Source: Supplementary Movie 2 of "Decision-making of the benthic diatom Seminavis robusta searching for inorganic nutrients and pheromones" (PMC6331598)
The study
The authors film a motile, single-celled benthic diatom and test how cell size, silicate starvation and exposure to sex-inducing pheromone (SIP) affect its behaviour around beads loaded with dissolved silicate (dSi, a nutrient) or with diproline (a mating-attraction pheromone).

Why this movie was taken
It belongs to the choice experiments, in which both bead types were added to the same well. The cells are small (24-27 µm long), starved of silicate ("-dSi") and not treated with SIP ("not induced"); a companion movie shows starved, induced cells. Single greyscale microscope view, no colour markers. The bead types are not labelled in the frames, so which object is which bead, and whether both types are in view, is unsure; the strain is not stated for this movie. The printed clock (min:s) runs from 00:00 to 10:00, about 1 s per frame, with many frames apparently duplicated; playback is accelerated 50 times. Scale bar 100 µm.

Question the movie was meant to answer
How do starved, non-induced cells move and distribute themselves relative to the beads over 10 min?

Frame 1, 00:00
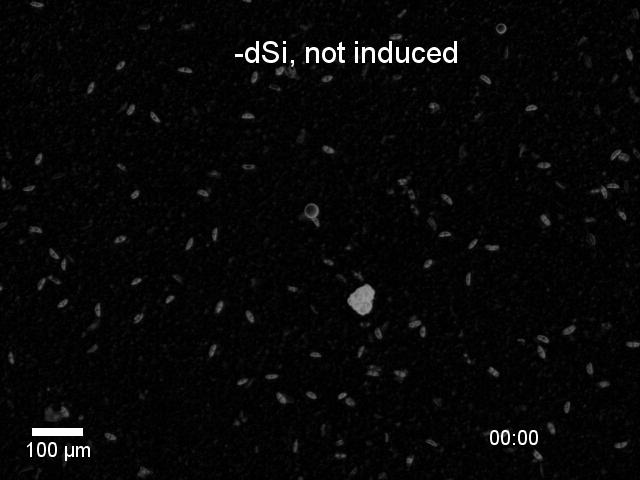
Seminavis robusta is a raphid pennate diatom: each cell lives in a silica frustule and glides over the bottom, in the standard model by secreting adhesive mucilage through its raphe slits and pulling on it with an actin-myosin system beneath. Every division needs dissolved silicate for new valves, so starved cells have reason to search for it, and earlier work showed that they gather at silicate-loaded beads but not at unloaded ones (PMC4742965). Division also shrinks the cells, and below about 50 µm they become sexually competent. At 24-27 µm these cells have the size for mating, but without SIP they should not be primed to seek diproline, which minus-type cells release and plus-type cells follow (PMC4726125). The experiment therefore asks where hunger takes a cell when food and a mating cue are both on offer.

At time zero the population is spread across the well floor as mostly single, spindle-shaped cells pointing in many directions, with no obvious gathering or shared heading. The compact bright mass, about 50 µm across, and the two smaller rings are candidate beads. The granular, irregular mass would suit an aluminium oxide particle, the silicate carrier in earlier work (PMC4742965), and the rings the beads used for diproline, but nothing in the frame labels them. One cell seems to touch a ring, which chance could explain, and a few lie near the mass without crowding it. One still frame cannot show who is gliding.

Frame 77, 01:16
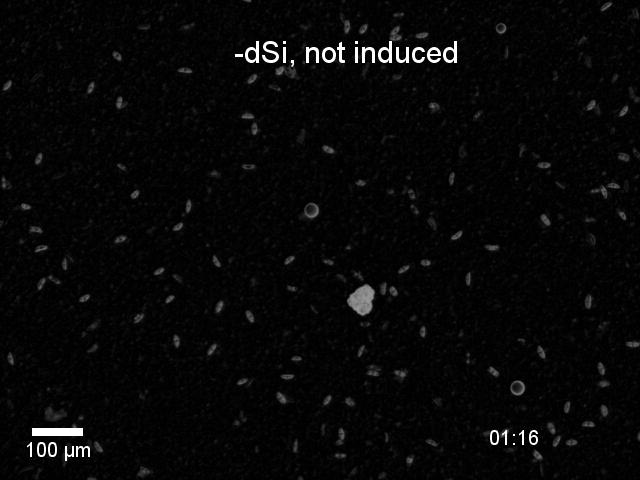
The population splits into gliders and cells that stay put, and the gliders are still searching without a visible gathering. At any moment roughly a fifth of the cells are gliding, typically at 2-3 µm/s and at up to about 4-6 µm/s in the fastest runs, consistent with raphe-driven traction; the rest are probably resting, stuck or with raphes not engaged. Some tracks change direction, so such run-and-turn paths sample the floor locally.

The cell that seemed to touch a ring had parted from it by 00:24, so that contact was not lasting capture. At the bright mass, one cell passes along the flank, runs outward to about 100 µm, reverses around 00:44 and comes back. Another touches the flank at 00:44-00:52, backs away, reverses around 01:00 and also returns. These are the two cells beside the mass now. Both reversed while heading away with nothing visible to hit, which could be an early response to leaking solute, though two cells are too few to exclude chance.

A third ring, about 30 µm across, appears blurred at 01:04 and sharp by 01:08, as expected for a bead sinking onto the floor. If it is loaded, its solute gradient is only now forming at the cells' level; small molecules should diffuse 100 µm within several seconds. No cell has visibly turned toward it yet.

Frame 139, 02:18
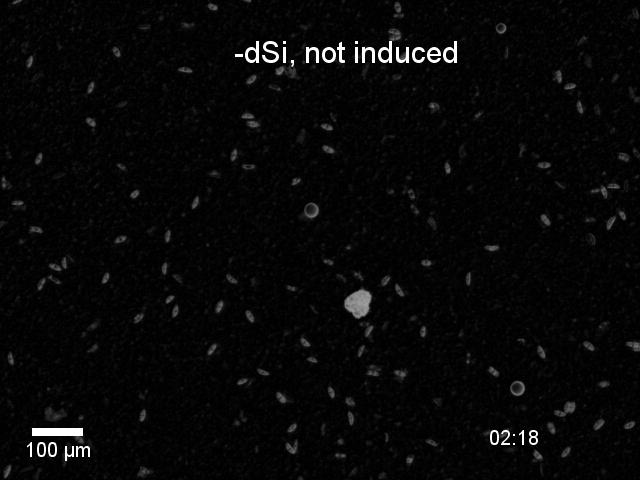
The gliders keep searching, and gliding cells probably also exert enough force to move an object. Between about 01:52 and 02:20 the bright mass drifts roughly 10 µm and turns. The drift starts just after a cell that had slid down its flank slips out of sight at the rim by 01:52, and a tip shows at another edge around 02:10, so a cell probably passes beneath. The rings and many resting cells hold position, which excludes stage drift and argues against fluid drift. A raphid diatom pulling on its mucilage could push the mass on contact, or drag it if mucilage sticks to it, and a cell hidden underneath would do either unseen.

A second cell slides down the same flank, runs on to about 90 µm from the centre of the mass, reverses around 01:51 and is back at the edge by 02:00. A third, drifting outward on that side, turns back at about 100 µm around 01:50. Raphe reversal thus brings both outward-bound cells back toward the mass. Another cell sweeps a smooth arc at about 2.5 µm/s, staying over 100 µm from the mass.

No cells collect around the rings, including the new one after a minute on the floor. Local traffic around the mass is suggestive, but lasting gathering is not yet evident.

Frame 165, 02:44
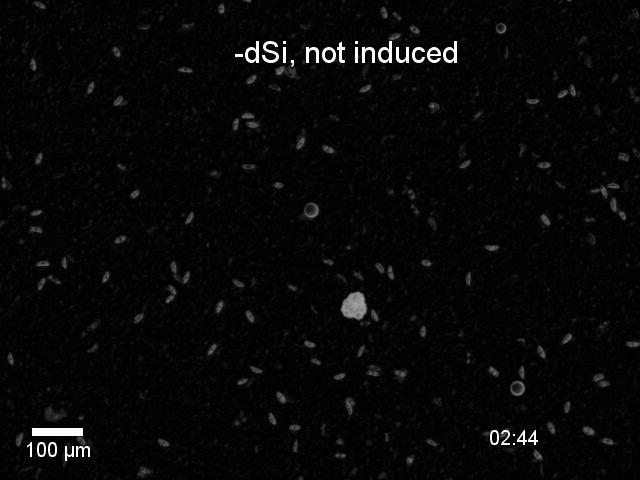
A starved cell works its raphe motor back and forth along the bright mass, and this pass makes the earlier "push or drag" idea more convincing. From just below the mass, it glides up one flank by 02:32, reverses, and backs down the same side by 02:44. It does not visibly swing round, which fits a switch in the direction of raphe traction. It covers roughly a body length in 4 s, about 5-6 µm/s.

The mass stays nearly still until about 02:36, when the cell presses against it, then moves some 7-10 µm to the side away from the cell by 02:40. Contact force is the likely cause. A neighbour also glides off and comes back.

Such reversals keep a cell near a spot, perhaps because it senses something there, but one visitor cannot show that. A cell also comes close to one ring late on, yet nothing accumulates at either object.

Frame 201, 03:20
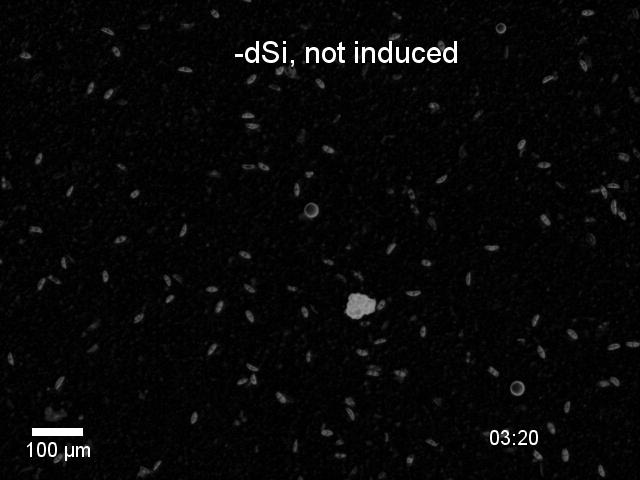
The starved cells still visit the bright mass without staying, and traction on it may include pulling as well as pushing. The cell on its flank at 02:44 reverses again, glides back up the flank from 02:50, stands clear of the mass by 02:56 and comes alongside two neighbours by 03:00 before moving off at 3-5 µm/s. Only after it has left does the mass turn sharply by 03:08 and then shift roughly 8-10 µm toward that flank, with no cell visible pushing from the opposite side. A mucilage tether could do this, though no strand is visible; a cell hidden beneath the mass fits the delay better.

One of the two neighbours then comes back after 03:08 at about 3 µm/s and lies against the mass at 03:20. One cell leaving as another arrives fits local searching, but also chance traffic in a mobile population.

The cell close to a ring at 02:44 is no longer beside it, so neither object yet holds a growing group.

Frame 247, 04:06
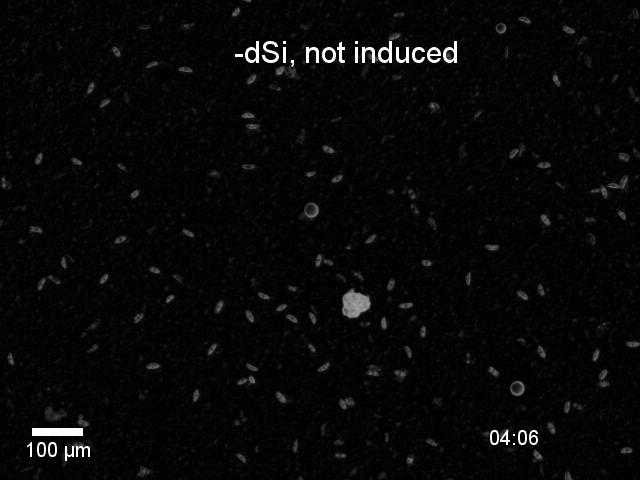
Individual encounters are lengthening without yet becoming capture. A starved cell glides up to the ring nearest the mass at about 3-4 µm/s, meets its edge by 03:28 and slips round it, slowing to roughly 1 µm/s between 03:36 and 03:44. It then leaves at about 5 µm/s toward the mass and slows again by 04:00 some 110 µm short of it, where it has come up against a resting cell. The slowing at the ring could be a response to solute, but dragging its raphe around an obstacle would also slow a cell, as the second contact shows.

At the mass, the cell on the flank at 03:20 slides round to the lower rim, is partly tucked under it by 03:36, and a cell, probably the same one, comes out from under another part of the rim by 03:50. There it meets a glider about a body length off the flank; they touch at 03:52 and part by 03:58. Collision, rather than contact with the mass, therefore interrupts this approach. Meanwhile another cell slips under the opposite rim by 03:54. The mass turns and shifts a few µm by 04:06, consistent with cell traction. Slightly more cells now lie within about 130 µm of it, but this small rise does not yet separate attraction from ordinary traffic.

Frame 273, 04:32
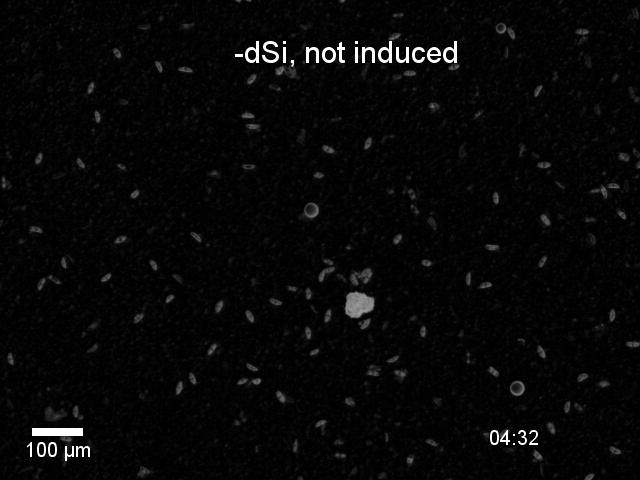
The starved cells now gather measurably around the bright mass: about fourteen lie within 130 µm, up from roughly eight at 04:00, and a few form the first small contact group. This is better evidence of local retention than single visits. A cell emerges at its edge by 04:10, probably one that had slid beneath, and then lingers close by. Two cells from another side come together by 04:16, touch the mass at 04:20, slip round its rim and join the lingering cell by 04:32. Another glides in from over 100 µm at roughly 4-5 µm/s, reaching the opposite edge, while several more collect on a third side without touching.

Not every glider responds: one comes near and backs away to over 100 µm, and another passes the flank without turning in. If solute is leaking, cells probably bias their reversals rather than steer straight to it, but crowding around an obstacle could also hold them. The mass shifts several µm after 04:24, again consistent with cell traction. One cell lies beside a distant ring, but no group forms at the rings.

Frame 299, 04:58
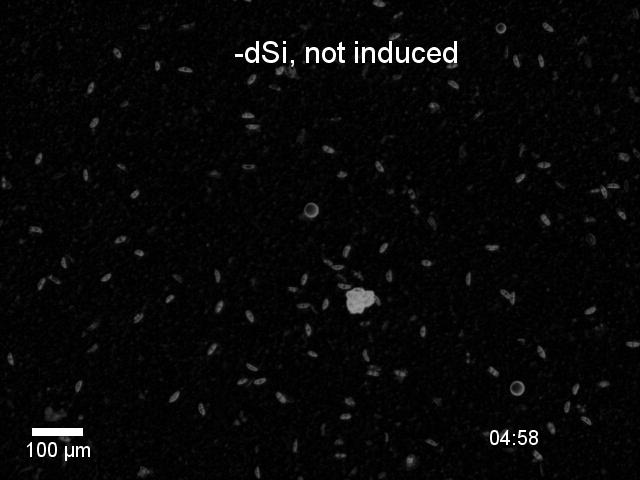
The starved cells visit the bright mass in turn, so retention acts loosely: the small contact group begins separating by 04:36. One cell, probably from that group, glides outward at about 3 µm/s. Another approaches from the same side after 04:48 at roughly 5-6 µm/s. A third closes in from a different side and is lost against the mass by 04:54, perhaps on or beneath it.

By 04:58 one cell lies along the near rim, another hugs the opposite flank and a third probably overlaps the edge. Yet roughly eight to ten cells stay within about 100 µm throughout, so arrivals roughly balance departures. Most of the reversals that can be followed within 350 µm, about seven of ten, come while a cell is heading away from the mass. Partial retention by a leaking solute that cuts outward runs short would fit; brief trapping by an obstacle would not easily turn cells that are already clear of it.

The mass stays nearly still until about 04:54, then turns and shifts some 7 µm while cells touch it, again suggesting raphe traction. The cell beside the distant ring has left, and no group forms at any ring.

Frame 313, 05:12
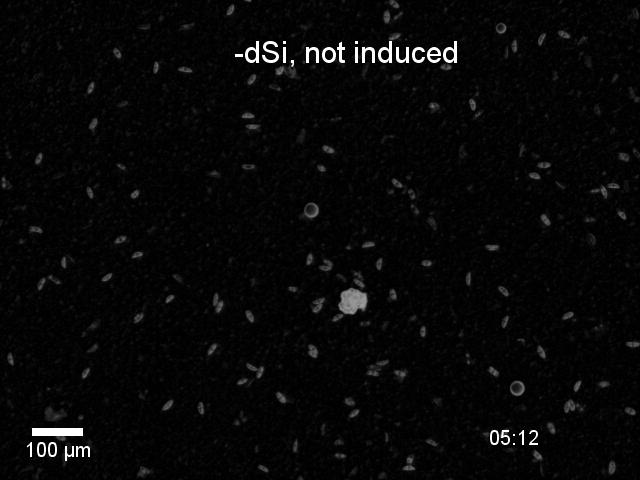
The starved cells keep working around the bright mass without settling, and raphe traction probably moves it again. The mass jumps about 15 µm between 04:58 and 05:00, away from the cell on its flank, leaving a gap between them. A push from that cell fits, though the cell on the near rim or a hidden one could have pulled. The mass then only turns, showing how intermittent the traction is. The flank cell probably slides back round the rim and lies just off it by 05:12, while another cell emerges from the opposite edge by 05:08, supporting passage beneath.

About ten cells remain nearby. Two gliders meet beside the mass, and farther out one travelling at roughly 3 µm/s reaches a resting cell and stays against it to 05:12. Collision explains these contacts: without SIP, mate-searching is not expected, and such brief touching is not evidence of mating. The persistent neighbourhood still fits weak retention or obstacle crowding; no group forms at the rings.

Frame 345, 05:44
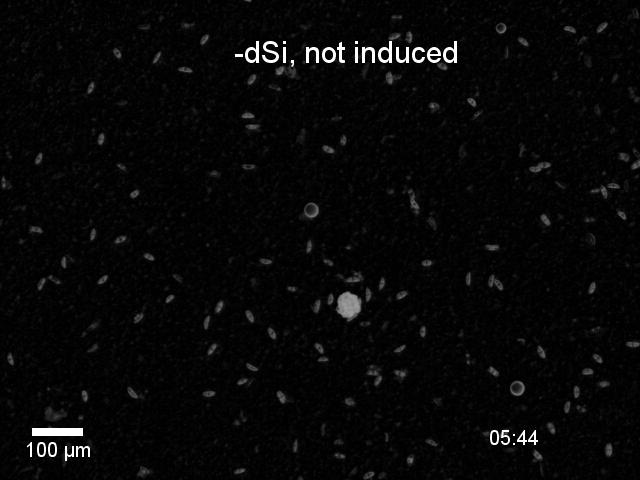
Raphe reversals, rather than capture, continue to set where these starved cells go. One glides toward the ring nearest the mass at about 2 µm/s, brings its tip to roughly 30 µm from the rim by 05:32, pauses, then after 05:40 backs off along almost the same line. With nothing visible to hit, this shows that obstacles are not needed to turn a cell back. Its run toward the ring was also a run away from the mass, out to some 140 µm, and the reversal takes it back toward the mass. It could be spontaneous, but it is what a cell losing a solute that leaks from the mass would do. A second cell turns back in the same way about 110 µm from the mass near 05:40.

Around the bright mass, some eight to ten cells remain nearby. Two on one flank separate, then lie close together again, while another emerges at the opposite edge by 05:28. The mass holds until then, rocks about 6 µm one way and back, and jumps roughly 13 µm between 05:38 and 05:40, consistent with intermittent traction from these cells.

Farther out, two touching cells part by 05:24, and one returns at about 5 µm/s to lie beside the other by 05:40. Their separation weakens any mating reading; the return could be another reversal. No group forms at the rings.

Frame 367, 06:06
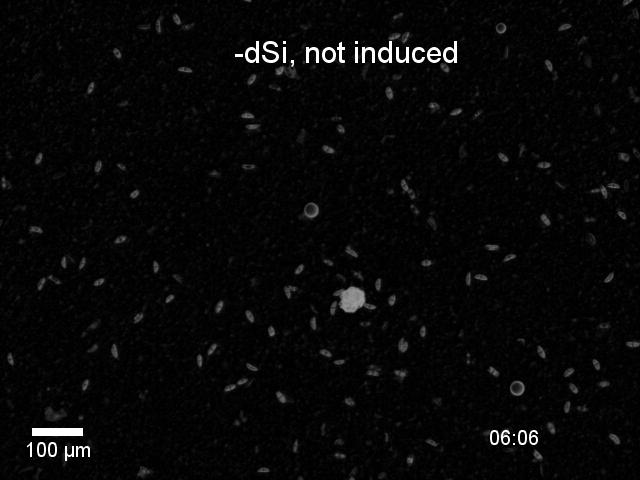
The starved cells now touch the bright mass on two sides, but they also keep leaving it, so loose retention fits better than capture. One cell quits the flank and curves outward at about 4 µm/s, ending well clear of the mass. A cell emerges beneath its lower rim by 05:48, probably slides round the edge and lies on the flank at 06:06 beside a second cell. A third slowly emerges on the opposite side from 05:56. The mass shifts about 7-9 µm away from the first emerging cell by 05:52, pauses, then moves about 10 µm after 06:00, away from the two flank cells, so pushing is the simplest reading.

The glider that had turned back toward the mass comes to within about 90 µm of it, passes alongside, and reverses again around 05:56 without touching anything, so contact is not required.

The cell that backed off the nearest ring keeps going at about 2 µm/s, and no group forms there. The distant touching pair parts by 05:48; elsewhere, two gliders meet and overlap at 06:06, probably another chance contact.

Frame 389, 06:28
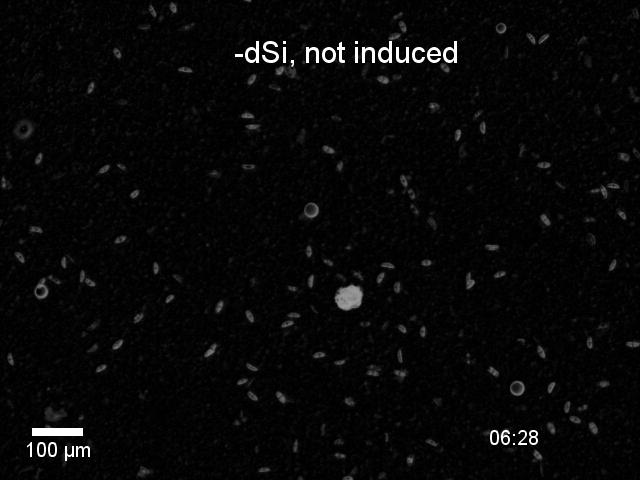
The starved cells empty the visible rim of the bright mass by 06:28, but probably not by leaving: at least two seem to slide onto or beneath it. The cell that had emerged on one side stands free by 06:10, reverses and disappears back under the edge by 06:20. The flank cell holds just off the mass until 06:16, returns at roughly 3 µm/s, and is lost against it by 06:28, when the mass looks broader on that side.

The mass barely moves until 06:16, turns, then shifts about 9 µm after 06:24, toward where that flank cell lay. Pulling, or traction from a hidden cell, now fits better than pushing. Just outside, two gliders collide at 06:24 and part by 06:28, so traffic alone also produces contacts.

A fourth ring sinks into focus by 06:24 and a fifth is still settling, giving cells there new potential sources; none gathers yet. One cell glides toward the ring nearest the mass at about 2 µm/s, still some 80 µm away.

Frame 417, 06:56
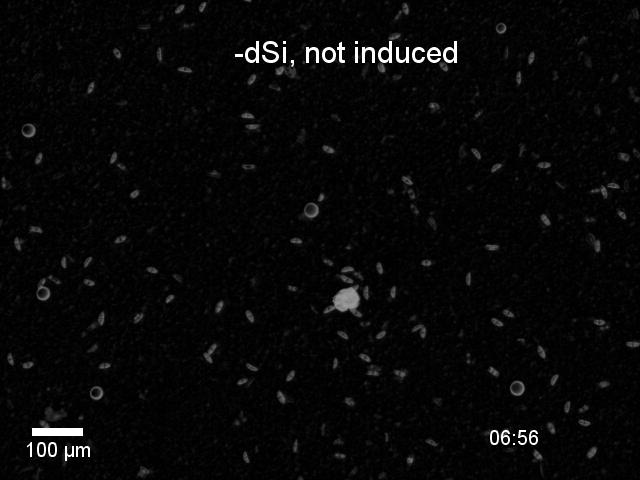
The starved cells now form the largest contact group yet at the bright mass, strengthening local retention over chance visits. Hidden cells probably supply part of it: from 06:32 cells protrude from the bare rim, supporting the earlier idea that they had slid beneath. Others arrive; one turns in after touching a neighbour at 06:34, slides down the flank just off the mass until about 06:48, then backs up along nearly the same line. By 06:56 three cells protrude from different sides and three more lie within about a body length. Leaking solute could be promoting such reversals, though crowding around an obstacle remains possible.

The mass turns but shifts only about 5 µm despite these contacts, probably because tractions from several sides partly cancel.

At the nearest ring, the approaching cell turns aside some 50-60 µm short, while another arrives from the opposite side at about 3 µm/s and stays at the rim from 06:48. The fifth ring has settled and a sixth lands by 06:52; neither has gathered cells.

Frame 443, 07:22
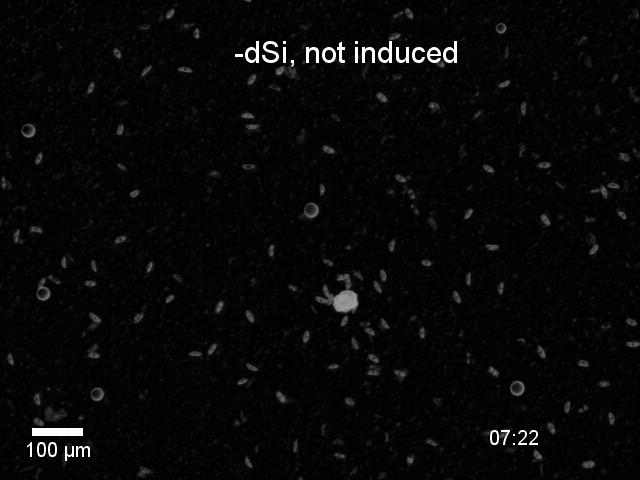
The starved cells are now held around the bright mass for longer, which further supports local retention. Two cells lie on one flank by 07:00. They merge with the rim by 07:04, then form a packed bundle that fans out into about three cells by 07:18 and is still there at 07:22. Some of these cells probably slid out from beneath. A dissolved gradient should be roughly symmetrical, so this one-sided bundling suggests that contact or sticky mucilage adds to any chemical retention.

Turnover continues: one flank cell backs away until 07:08, while others reach the top and bottom edges. Around a dozen cells now lie within about 100 µm, up from eight to ten. The mass shifts only about 5 µm even with the bundle on one side, so balanced traction may not be the whole explanation; some cells may simply not be pulling.

At the nearest ring, the single visitor rocks outward by some 10-15 µm, returns by 07:12 and edges out again. Reversals can therefore hold one cell near a ring, but no group joins it.

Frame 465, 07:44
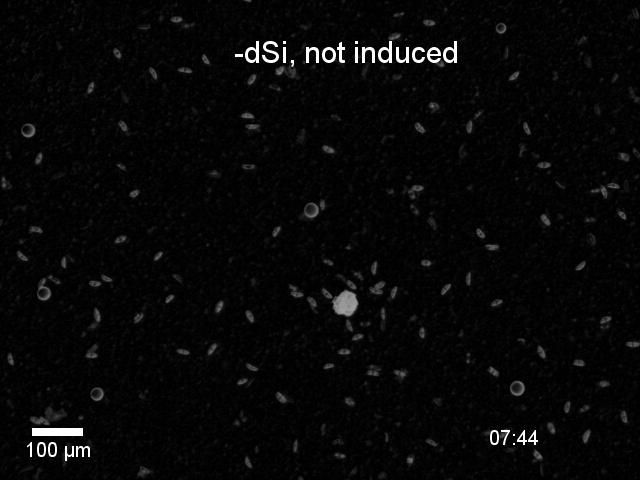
The starved cells loosen their contact with the bright mass without leaving its neighbourhood, so retention does not depend on lasting attachment. The packed flank bundle opens by 07:28 and has backed away by 07:36, which weakens my suggestion that sticky mucilage was holding it. One cell, probably from that bundle, lies close to the same flank again at 07:44. Another glider comes in at about 5 µm/s, meets several cells just short of the mass by 07:36, then apparently backs out.

Twelve to fourteen cells remain within roughly 100 µm. The five reversals that can be followed within 350 µm all happen in cells heading away from the mass, which is how a leaking solute could hold a neighbourhood without holding individuals, though collisions among crowded cells could turn some of them. A cell below the mass backs out of sight under the rim by 07:26, and a different one glides in from farther out to take its place by 07:36. The mass shifts some 6 µm early, then mostly turns.

At the nearest ring, the visitor returns to the rim at about 5 µm/s by 07:36 and stays, still alone.

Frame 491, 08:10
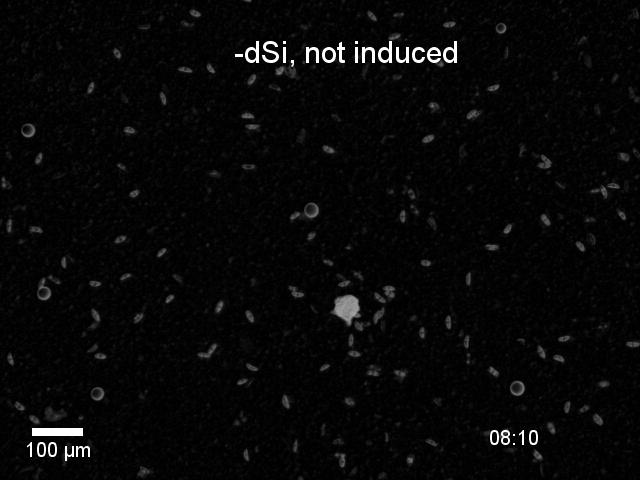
The starved cells keep recycling around the bright mass, so retention still acts on the neighbourhood rather than by holding individuals. Along one side, gliders crowd into a loose arc by 07:56, then regroup by 08:06 with several touching just off the mass. Other cells reach the mass or emerge from beneath it, and by 08:10 tips protrude on three sides. About a dozen cells remain nearby, consistent with outward runs being cut short by reversal, as in three cells around 07:56-08:00, helped by collisions.

One cell touches the lower rim at 07:52 and backs out at roughly 2 µm/s. The mass follows by about 6-10 µm by 08:00, which suits a mucilage tether, though hidden cells could also move it and it partly shifts back by 08:06.

At the nearest ring, the long-staying visitor slides round the rim and leaves at about 2.5 µm/s after 07:56, so it was delayed, not captured. Another glider reaches the opposite rim by 08:10: this ring has turnover too, but no group.

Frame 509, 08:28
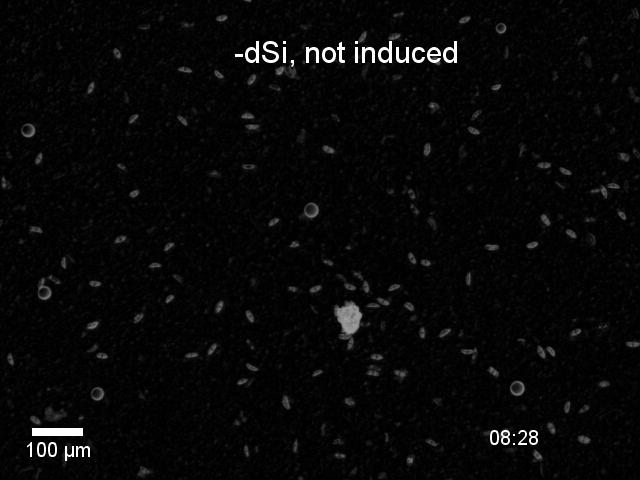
The starved cells, still about a dozen around the bright mass, probably now tip and shove it back and forth. Between 08:12 and 08:14 the mass jumps about 13 µm away from a chain of cells that had been touching its lower rim, leaving them behind. Its outline shrinks by roughly a sixth at the same time, as if it tilts up on an edge. Between 08:16 and 08:20 it swings back some 25 µm, the largest shift yet, and its outline spreads again; then it stays almost still. Most of the return falls within 2 s, about 9 µm/s, faster than the gliders, so rolling or toppling off the cells probably adds to any raphe traction. A cell lies at the rim it vacates, and could have been beneath it.

By 08:28 the cells on that vacated side form an open arc, most of them just clear of the mass, while two touch the opposite rim. Loose retention persists without attachment.

The glider at the nearest ring departs at about 4-5 µm/s after 08:20, again without leaving a group. Farther out, another glides roughly 80 µm and comes to a resting cell, so contacts also form away from any bead.

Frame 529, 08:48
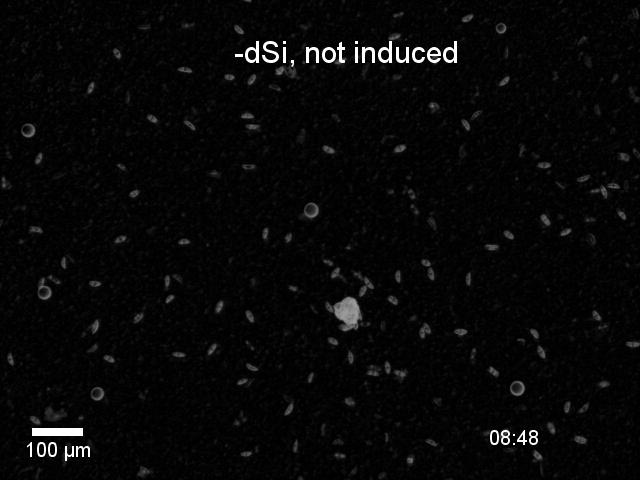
The starved cells trade contact sites around the bright mass while roughly ten to twelve stay nearby, so retention remains loose. Two cells on the lower rim hold on until about 08:36, then back clear by 08:44. Meanwhile the open arc on the opposite side breaks up. One of its cells edges outward at about 2 µm/s, reverses around 08:40 and glides back toward the mass at 6-7 µm/s. Reversals that return cells like this could keep the neighbourhood populated, whether solute or collisions trigger them.

The mass stays almost still until 08:40, then turns and moves some 13 µm toward the former arc. The departing lower cells are already separated from it, so a hidden cell pulling from beneath fits better than their pushing. By 08:48 cells show at its left and lower rims, supporting that hidden supply.

Farther out, a glider meets a resting cell by 08:32 and pivots round it, still alongside at 08:48. Contact can therefore delay a cell without any bead. No group forms at the rings.

